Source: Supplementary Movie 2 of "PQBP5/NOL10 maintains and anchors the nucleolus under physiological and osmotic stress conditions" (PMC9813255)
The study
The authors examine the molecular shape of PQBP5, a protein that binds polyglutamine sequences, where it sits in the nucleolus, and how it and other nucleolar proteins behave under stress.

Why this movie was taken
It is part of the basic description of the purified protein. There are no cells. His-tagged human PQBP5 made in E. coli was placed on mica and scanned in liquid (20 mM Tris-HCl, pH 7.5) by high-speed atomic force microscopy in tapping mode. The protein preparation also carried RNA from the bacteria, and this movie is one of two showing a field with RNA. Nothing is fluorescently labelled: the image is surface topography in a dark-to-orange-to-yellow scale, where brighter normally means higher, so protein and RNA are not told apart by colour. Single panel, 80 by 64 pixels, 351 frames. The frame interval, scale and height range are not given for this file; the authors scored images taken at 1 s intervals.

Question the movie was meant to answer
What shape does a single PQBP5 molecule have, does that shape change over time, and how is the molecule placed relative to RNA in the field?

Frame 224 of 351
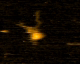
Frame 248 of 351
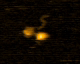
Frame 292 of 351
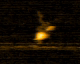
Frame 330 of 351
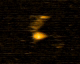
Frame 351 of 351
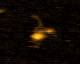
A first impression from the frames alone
Chain material extends from both sides of the strand at once, as if draped across it with the lump in mid-chain. At 301 a thin arm leaves one side near the strand's bend while a lump sits on the other side at similar height. At 311 a long thin branch runs out on the old side while the lump-bearing ladder lies on the new side. At 331 a lump-bearing arm forks from the strand, and by 341 the chain is entirely on the old side. If there is one chain, its lump is not at its tip and the chain passes over the strand there. This fits the authors' description of a globule in the middle of the chain contacting RNA. Two flexible segments leaving the core, or a side branch of the RNA, would look similar (inference).

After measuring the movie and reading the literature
Protein tail briefly seen astride an RNA-like strand
In about a quarter of the late frames (15 of 60) of one molecule, floppy tail material shows on both sides of a neighbouring strand, but never for more than two frames running, which fits a tail swinging about and does not show that it is draped over the strand.

PQBP5 appears as a bright folded core with a fast, disordered tail, at the foot of a thin strand the authors take to be RNA. The first reader saw tail material on both sides of the strand and proposed a chain draped over it with its lump in mid-chain.

Three tests this needs failed or came out weak. If the tail lay over the strand, the strand should look taller in two-sided frames. It does against empty rows, but once rows are matched and each frame counted once it is no taller than in one-sided frames (p=0.48); only frames 301, 302 and 333 rise strongly. Two-sided frames are not significantly tied to side changes (9 of 15 against 16 of 44, p=0.14). In Movie 3, which also has a strand, none of 48 frames with side material is two-sided, although the core sits elsewhere there.

What is seen is modest. In this single molecule, 15 of 60 frames from 278 to 337 carry connected material on both sides; the number runs from 22 to 7 with threshold. In 13 of 74 frames both sides are bright in the same scan row, so slow scanning alone does not explain them all. Equal-sized control zones fill in 4-15% of frames, so a single branch, such as the one at 311, may be a passer-by.

The two-sided state lasts one or two frames, at most about 0.14 s if the 0.07 s interval in Fig. 1b applies. It is no commoner than two unrelated sides would give. Material on one side tends to fall as the other rises (rho -0.33), which both a swinging and a sliding chain predict. The lump changes side, and the thin branch at 311 joins near the strand base.

Movie 1 has no strand. With the Movie 2 strand drawn in, its free tail is two-sided in 25 of 267 active frames, and in 6 of 55 in the best-balanced window against 16 of 57 in Movie 2; the excess fades when windows are pooled. Two arms also appear there without a strand.

The paper's Fig. 1b cartoon already places core and remaining chain on opposite sides of the strand, with a lump at the contact. The most economical reading is one mobile tail swinging beside the strand and perhaps straddling it for moments. One chain, crossing over, and sliding are all untested; an end label and trace/retrace images would be needed.

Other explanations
1) Chain draped and held by a mid-chain lump, about 10%. For: 13/74 same-row frames; large ridge rise at 301, 302, 333; Fig. 1b cartoon. Against: runs of 1-2 frames, not above chance, lump changes side, 0/48 in Movie 3, no general ridge rise beyond one-sided frames.
2) Sliding with length exchange, about 5%. For: negative correlation. Against: swinging gives the same; constant total length untestable.
3) Two flexible segments or a second chain, about 15%. For: two arms >=10 px in Movie 1 without a strand, 27/295 frames, and off-strand in Movie 2, 34/351. Against: sides trade off; many such pairs are small and could be one blurred chain.
4) Passing fragments or scan streaks as the whole account, about 7%. For: control zones 4-15%. Against: material is joined to the molecule and outnumbers controls.
5) Side branch of the strand, about 3%. Against: no branch in the strand median for 81-215; the arm changes side.

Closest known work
Nearest: PMC9813255 (source; opened). Same molecule, movie and contact cartoon. Left as new: only the frame counts of brief two-sidedness and the side trade-off.
PMC9776203 (review of HS-AFM of disordered proteins; opened at passages). Same: fast tail beside a near-stationary globule (PQBP-1), lumps joined by disordered chain, pixels in a frame taken at different times. Differs: no tail crossing a nucleic acid strand in the passages read.
PMC8449409 (search opening only): disordered E-cadherin tail moves over its bound folded ligand; protein, not RNA.
PMC7731963 (search opening only): HS-AFM of APOBEC3G with ssDNA; folded domains.

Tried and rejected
Row-level ridge rise as proof of crossing: withdrawn after the frame-level test (p=0.48 against one-sided frames). Mutual exclusion of sides: not robust to detector or threshold. Side-switch enrichment: p=0.14. Strand specificity: p=0.03 in one window, 0.14 pooled, frames not independent. Repeat in Movie 3: 0 of 48. Noise for the whole set: rejected; kept for single frames. Pure row-to-row aliasing: insufficient. Control line 'x' in a check is invalid and ignored; the first mask script failed and was replaced. Backward-scan images not supplied.

